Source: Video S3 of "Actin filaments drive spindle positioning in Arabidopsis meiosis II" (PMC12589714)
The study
The authors ask what positions the spindles in Arabidopsis thaliana male meiocytes, which lack centrosomes and divide by simultaneous cytokinesis. They compare wild type (Col-0) with jas, a mutant already known to have a disrupted organelle band, the layer of organelles that lies between the two spindles of meiosis II.

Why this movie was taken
To follow spindles live in the jas mutant, at the scale of a whole anther. Single panel. Green is TUB-GFP, which reports tubulin (microtubules). Light-sheet microscopy of a dissected flower bud in agarose at 21 °C, 20× objective, one selected z-plane. The printed clock runs from 0 to 315 min; the methods give a stack every 45 s, but the distinct frames fit about 1 min per step. Scale bar 5 µm. No drug treatment is mentioned for this movie.

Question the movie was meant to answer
How does the tubulin signal in the meiocytes change over time, and how are the spindles positioned relative to each other within a cell?

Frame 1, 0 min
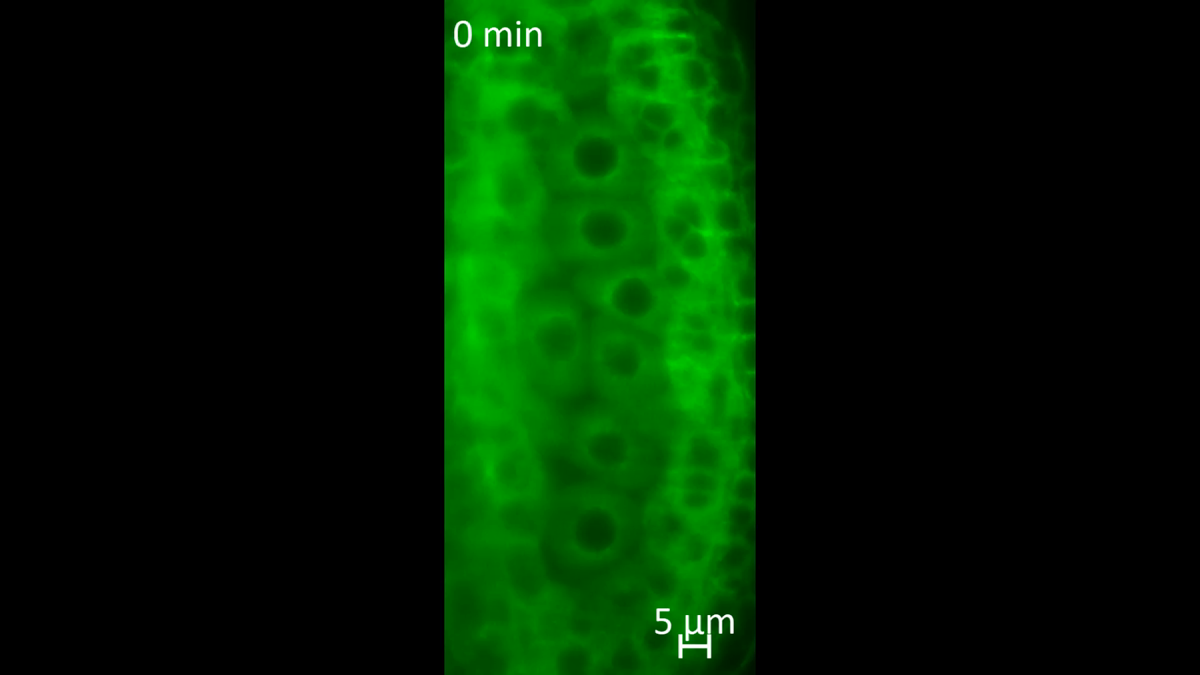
This is an anther lobe, with male meiocytes in a column inside the locule, wrapped by the tapetum, which nourishes them, and by outer wall layers. Arabidopsis meiocytes lack centrosomes, so microtubules gathered around the nucleus must organise a bipolar spindle after the nuclear envelope breaks down. Normally, meiosis I leaves two chromosome groups in one shared cytoplasm, with an organelle band between them. Two spindles then form, one on each side of the band, and only after meiosis II do walls partition all four products at once. In earlier work, jas lost this band, its second-division spindles lay with poles close together, and it produced unreduced (diploid) pollen (PMC5853252). The topmost meiocyte here is the same cell as in the authors' zoomed jas movie, so this is jas, and the movie can test whether the band keeps the second-division spindles apart and sets their angle.

The meiocytes are still in prophase I, probably late. About seven in this plane each have a single round nucleus, roughly 7 µm wide, that excludes TUB-GFP, implying an intact envelope. Tubulin is modestly enriched around several nuclei, consistent with a perinuclear microtubule array, though single filaments are not resolved. No spindle is present yet. The neighbouring tapetum has a stronger tubulin signal, and some of its smaller nuclei lie in pairs, as expected for cells that become binucleate around meiosis.

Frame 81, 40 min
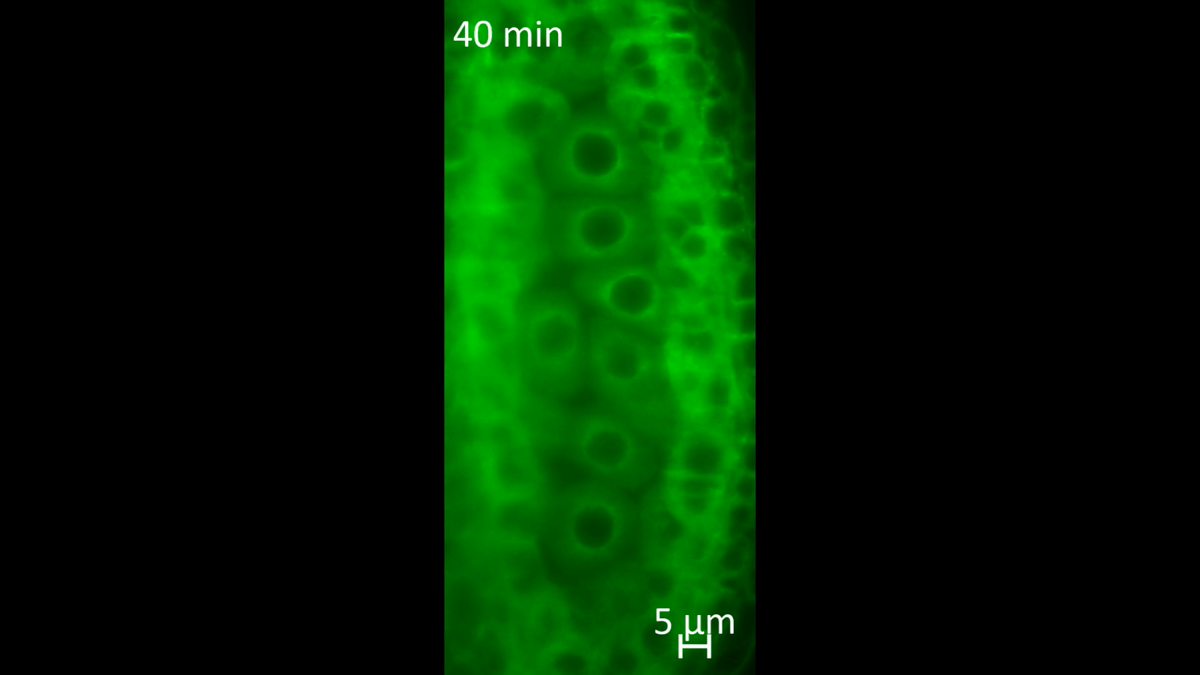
The meiocytes are gathering microtubules at the nuclear surface, preparing to build spindles without centrosomes. Over these 40 min the diffuse TUB-GFP halo gradually sharpens into a thin, brighter rim hugging most of the nuclei, clearest in the upper three meiocytes and at the lowest one. In earlier live imaging of Arabidopsis meiocytes, a full perinuclear ring was a late prophase I state that precedes envelope breakdown, so this strengthens the late-prophase reading. Nucleation at the envelope, capture of existing microtubules, or both could build the rim; total tubulin need not rise.

The nuclei stay round and still exclude tubulin, so the envelopes are intact and no spindle has started. The cells change at a similar pace, as expected for meiocytes in one lobe, which are linked by cytoplasmic channels in early meiosis. Nothing here tests jas yet, since the organelle band matters only after the first division.

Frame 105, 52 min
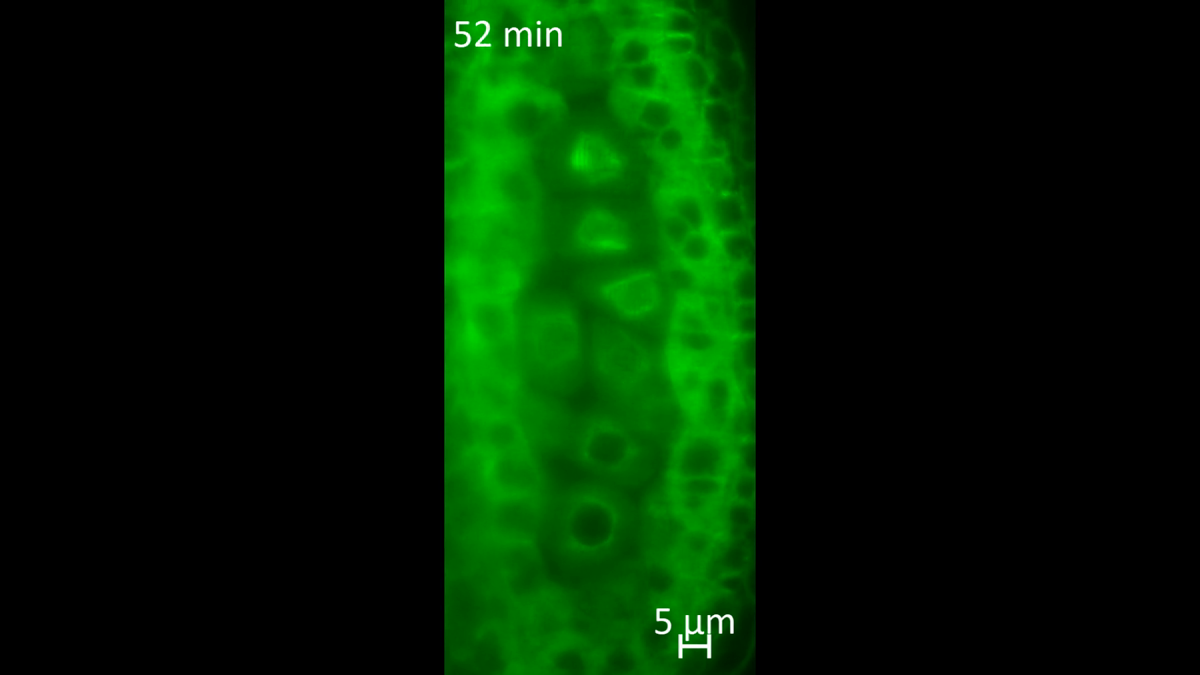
The meiocytes have begun to enter division: their nuclear envelopes are breaking down, and microtubules are moving in to build the first-division spindles. Until 49 min every nucleus still excluded TUB-GFP. Tubulin then filled the nuclear space of the upper two cells by 50 min, of the third by 51 and, more faintly, of the two middle ones by 52. The lowest two remain intact, so breakdown passes down the column within minutes. A cell-cycle signal spreading through cytoplasmic channels could explain this order, as could a slight age gradient.

In the upper three cells the round rim has become angular, with thick bundles along one side. The microtubules are probably being bundled and sorted by motors and crosslinkers. The surrounding cytoplasm dims, consistent with tubulin being drawn into these arrays. None is clearly bipolar yet, and since this is meiosis I, their varied orientations do not test jas.

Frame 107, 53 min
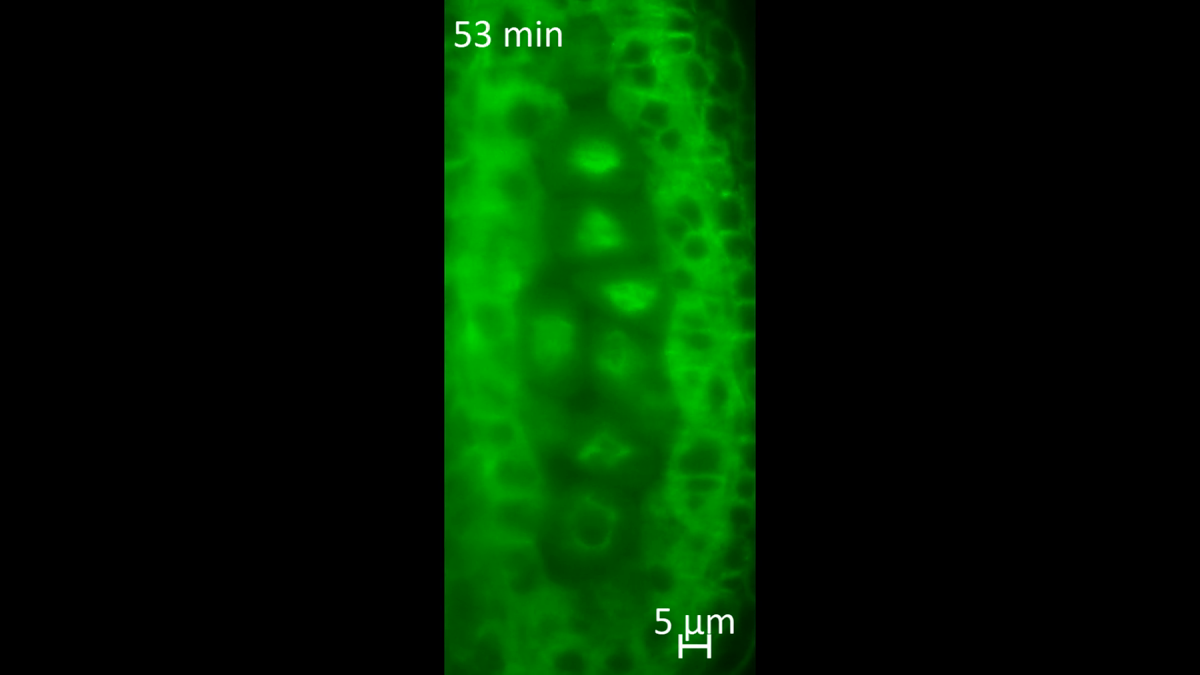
The meiocytes are converting their perinuclear microtubules into compact first-division spindles, and envelope breakdown has now reached the bottom of the column. The sixth cell, whose nucleus excluded TUB-GFP at 52 min, has lost its round rim, which has collapsed into a small diamond with two bright corners. The lowest cell's rim has turned angular and tubulin is entering its interior, so its envelope is probably just failing. All seven cells thus began breakdown within about 3 to 4 min of one another, which favours tight coupling but does not exclude an age gradient.

In the upper three cells the hollow arrays have filled and condensed. The topmost is now lens-shaped, about 8 µm long and tapering at both ends, probably an early bipolar spindle lying across the column. The second is still triangular and the third wedge-shaped, suggesting that poles are still being focused, as expected without centrosomes, although a tilted spindle could look similar. The two middle cells lag, the left one filled and the right one still patchy.

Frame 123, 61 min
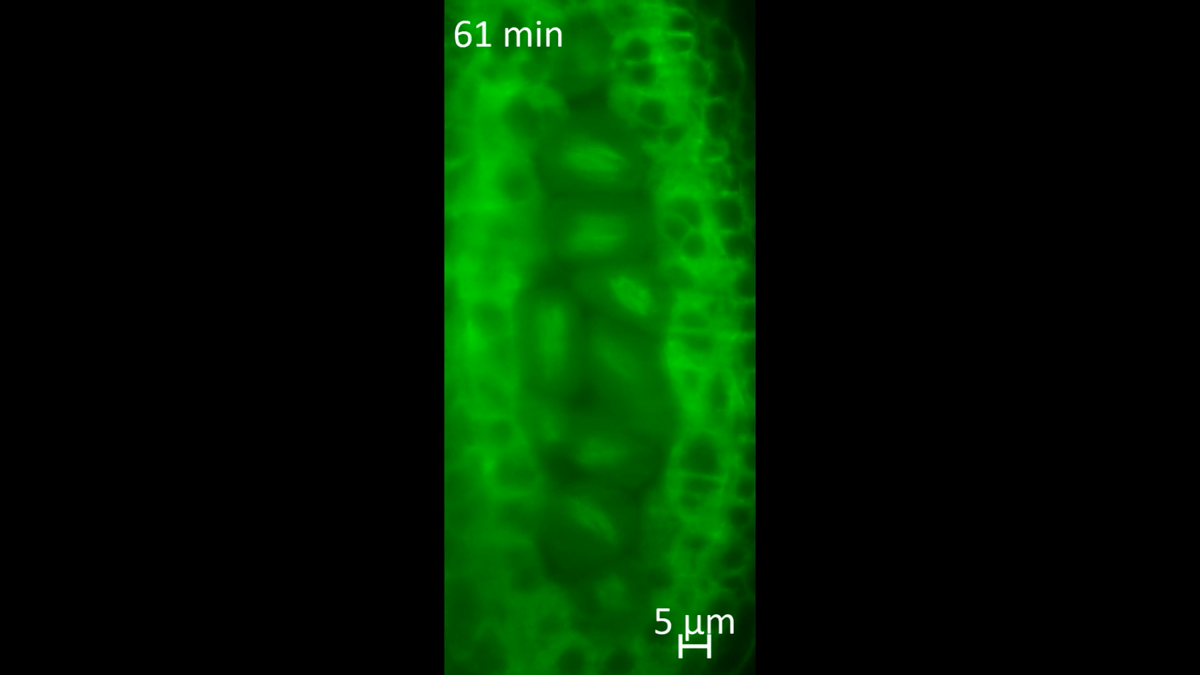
The meiocytes have focused their unshaped microtubule masses into elongated first-division spindles, so they have bipolarised within about 10 min of envelope breakdown. The second cell's triangular array has become a broad barrel with lengthwise bundles, and the left middle cell's rounded mass has stretched to about 12 µm along the column. The third cell compacted at 56 to 58 min, then lengthened obliquely, so its axis was still settling or tilting relative to the plane. Motors sliding and crosslinking microtubules probably gather their ends into poles, while chromosomes stabilise the bundles.

The lowest nucleus, which began to admit tubulin at 53 min, was still largely hollow at 54 and filled by 56, about the same 3 min that the upper cells needed. That cell now has a slender oblique spindle. The spindles look dimmer, perhaps because they spread or left focus, so I would not infer tubulin loss. No midzone gap shows anaphase, and neighbouring axes differ, suggesting that each cell sets its own.

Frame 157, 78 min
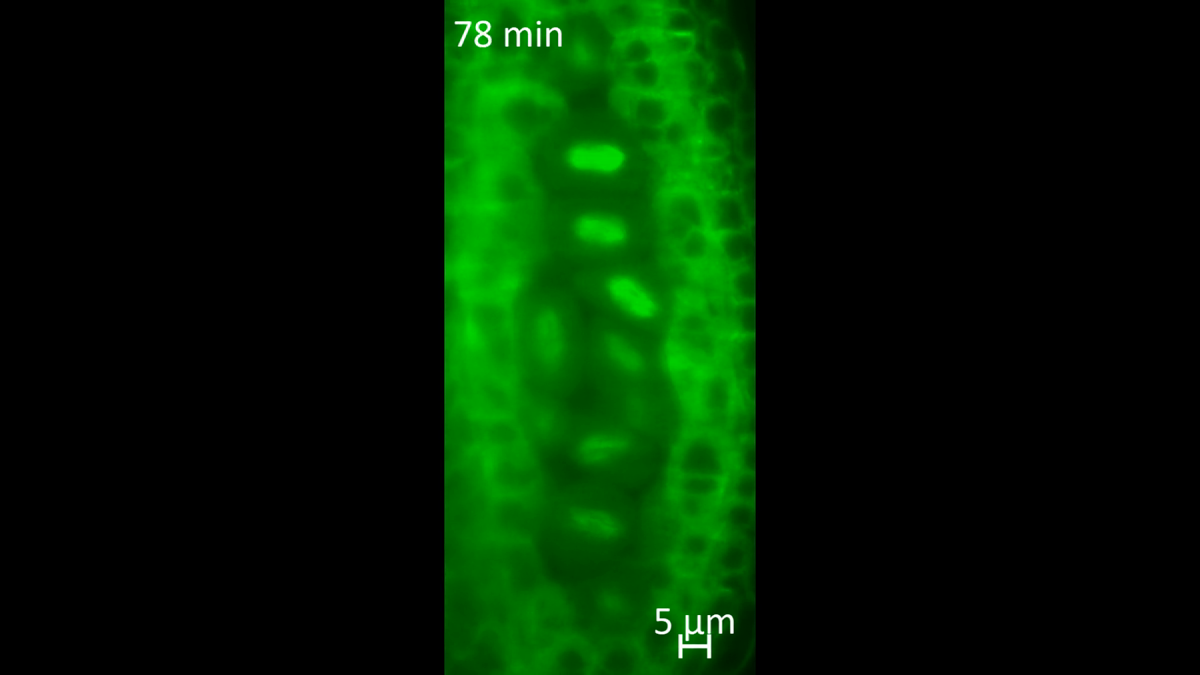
The meiocytes held their first-division spindles for about 12 to 15 min, then the upper three packed in much more tubulin and shortened slightly, probably marking the passage from metaphase I into anaphase I. Until 72 min these spindles stayed long and tapered, with lengthwise bundles, as if chromosomes were being aligned under balanced forces. Between 72 and 78 min the three brightened together, their spindle TUB-GFP nearly doubling, while the topmost shrank only from about 11 to 10 µm and its ends turned blunt. The tapetum hardly changed, so brighter illumination is unlikely.

In other plant cells, shortening kinetochore fibres and a thickening midzone accompany anaphase; that could explain this change. Chromosomes are unlabelled and no gap has opened, so late-metaphase compaction remains possible. The left middle and lowest spindles have brightened only slightly and so seem to lag, echoing the order of envelope breakdown. The lowest spindle swung from steeply oblique to nearly crosswise, showing its axis was not fixed at assembly, unless it tilted relative to the plane.

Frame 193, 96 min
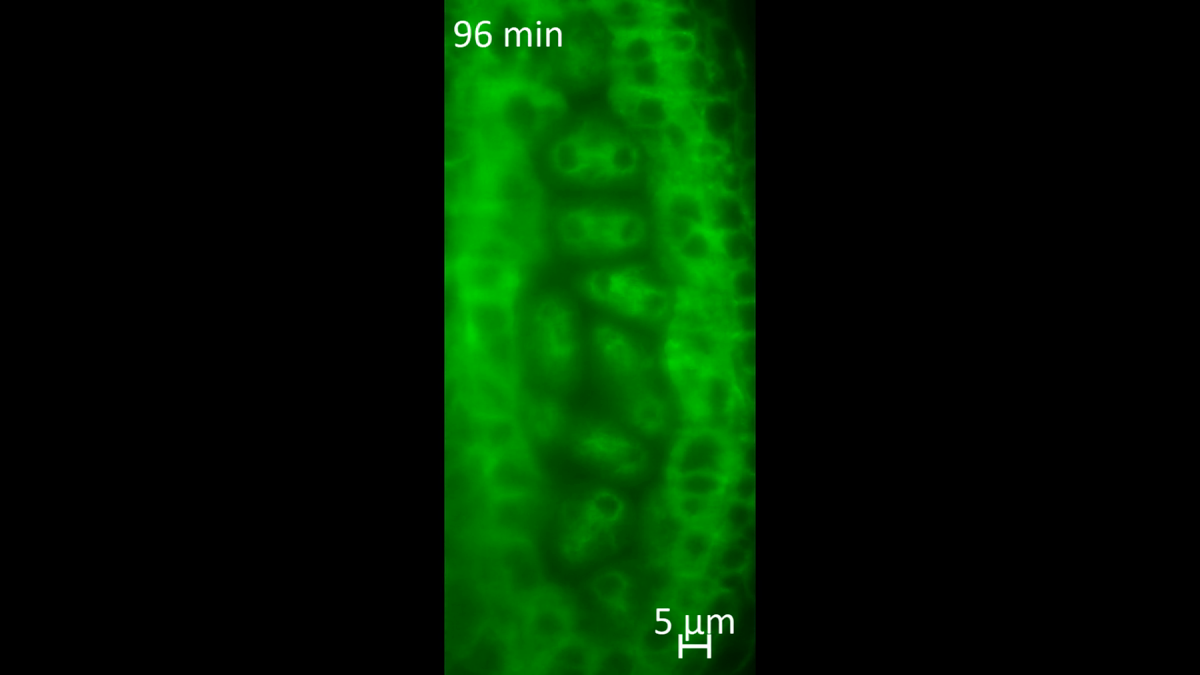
The meiocytes have finished the first division and are rebuilding two nuclei in each shared cytoplasm. Lengthening followed at once, from about 79 min in the upper cells, so the compaction at 78 min was probably anaphase I onset. By 84 min, small tubulin-poor zones, probably the separated chromosome groups, flanked a dense central array in the upper three cells. That array shortened from about 9 to 7 µm and widened until 90 min, suggesting that microtubules persisted in the midzone while pole-side fibres disassembled. It then faded quickly. By 96 min the topmost cell has two rimmed nuclei about 10 µm apart, joined by a loose network.

No partition is visible between sister nuclei, as expected with simultaneous cytokinesis. The organelle band should lie here, but TUB-GFP cannot show whether it is intact.

The lowest cell elongated from about 82 min and split by 84, some 2 min behind the upper cells, so the lag is real but small. Its array then swung from crosswise to steeply oblique by 93 min, perhaps as elongation pushed it along the roomier diagonal, although tilt may contribute.

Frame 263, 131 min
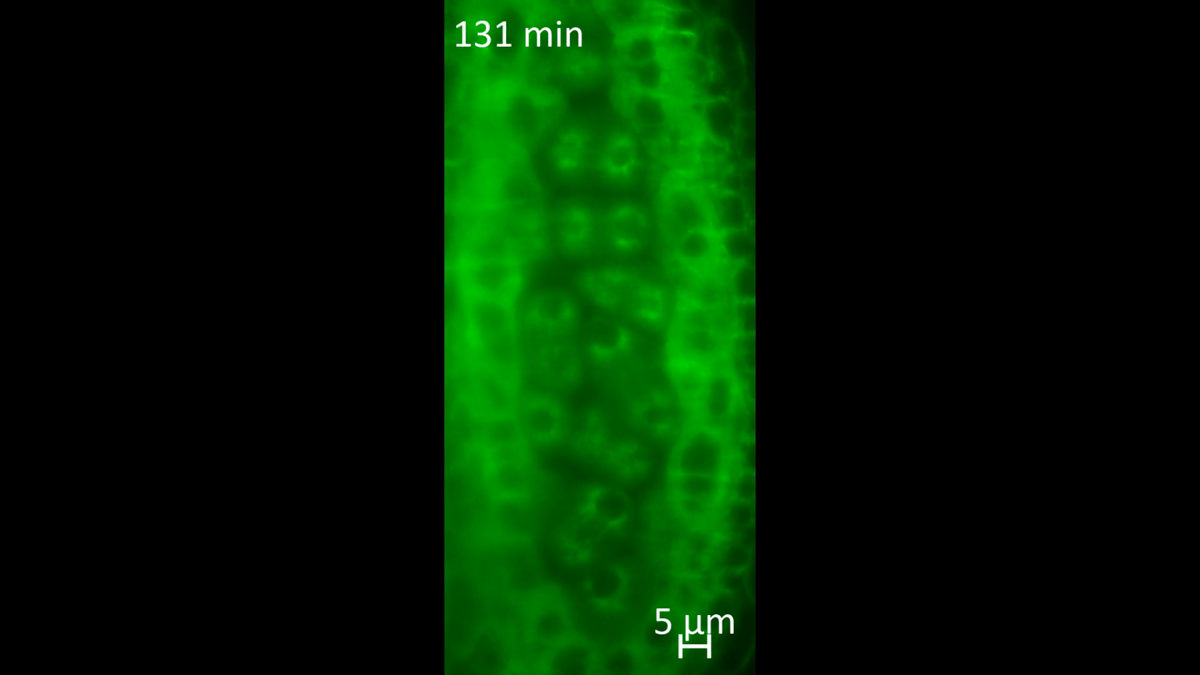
The meiocytes have passed through a short interkinesis and are now starting the second division, rearranging one shared microtubule network into a separate array around each nucleus. From 96 to 125 min the sister nuclei stayed tubulin-poor while a loose network linked them, with no wall between. By 131 min, in the upper two cells, TUB-GFP has gathered around each nucleus in bright patches and the cytoplasm between has dimmed. The left nucleus in each is partly filled and no longer sharply dark, so envelopes are probably failing. The lower cells still have dark nuclei with brighter edges, suggesting the upper cells lead, as in division I.

In the second cell a stripe about 12% dimmer crossed the network midway at 101 to 109 min, then filled in by about 120. It could be organelles excluding microtubules and later dispersing, or simply remnants of the first-division midzone clearing. A wild-type cell filmed for comparison shows no deeper or clearer stripe at this stage, so this stripe cannot report whether the band is present. The two arrays remain apart, roughly 8 µm between centres, and show no clear spindle axes, so relative positioning is still untested.

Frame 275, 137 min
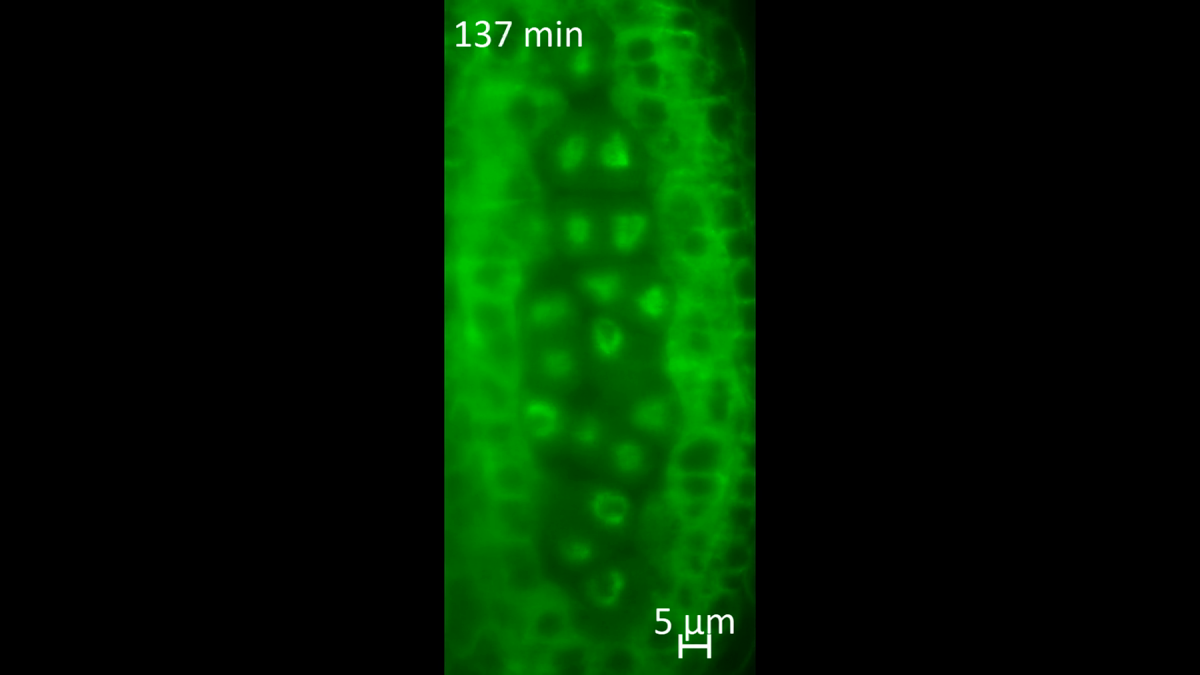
The meiocytes are building second-division spindles, and each shared cytoplasm is resolving into two compact microtubule arrays. In the topmost cell, the right nucleus kept a hollow rim until 133 min, then filled and brightened by 134. Its left sister was already filled, so envelope breakdown seems slightly staggered even within one cytoplasm, although focus could contribute. Lower down, several hollow rims persist but have brightened and become angular, so those nuclei lag, supporting the same top-to-bottom trend as in division I.

The left arrays of the upper two cells are now oblong, 5 to 6 µm long and roughly parallel to the column, while the right ones are triangular or wedge-shaped, so their poles are probably still being focused. The linking network has largely cleared, as if its tubulin were being recruited into the arrays. Sister arrays remain about 7 to 8 µm apart without fusing, though the topmost pair may have drawn slightly closer. The tubulin-poor gap alone cannot show an intact organelle band, and the final axes are not yet set.

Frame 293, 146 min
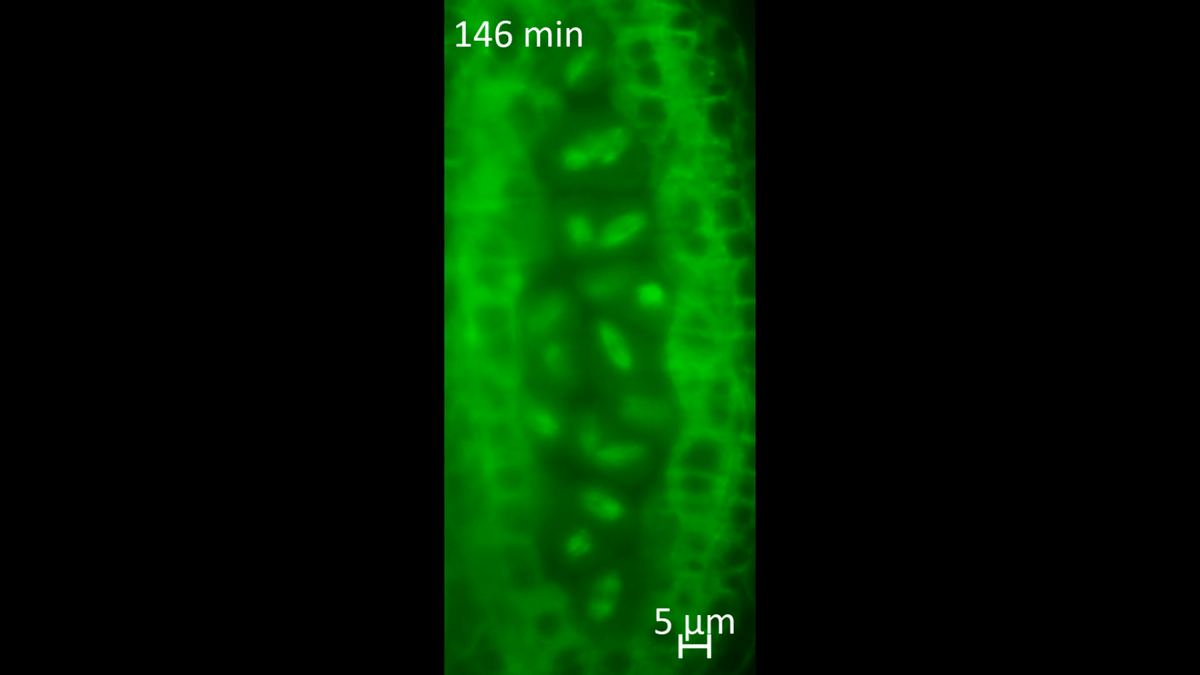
The meiocytes have bipolarised their second-division spindles, and in the topmost cell the two spindles have come together. At 140 min its arrays were separate, slender and nearly parallel. By 142 the right spindle's lower end met the left one, which was swinging crosswise, and by 146 they form one lumpy array about 12 µm long. Motors and crosslinkers could join microtubules from neighbouring spindles once they touch. This is what a failed organelle band would allow, but the band is unlabelled and overlap in depth could mimic fusion.

The second cell's spindles stay distinct. The right one lengthened to about 9 µm and rotated from steep to shallow, so its inner pole now lies close to its sister, which leans the opposite way. A lower pair also nearly touches, in a V. These axes are therefore still moving after bipolarity.

The remaining hollow rims filled between 138 and 140 min and became tapered spindles within about 5 min, so the lower cells have nearly caught up.

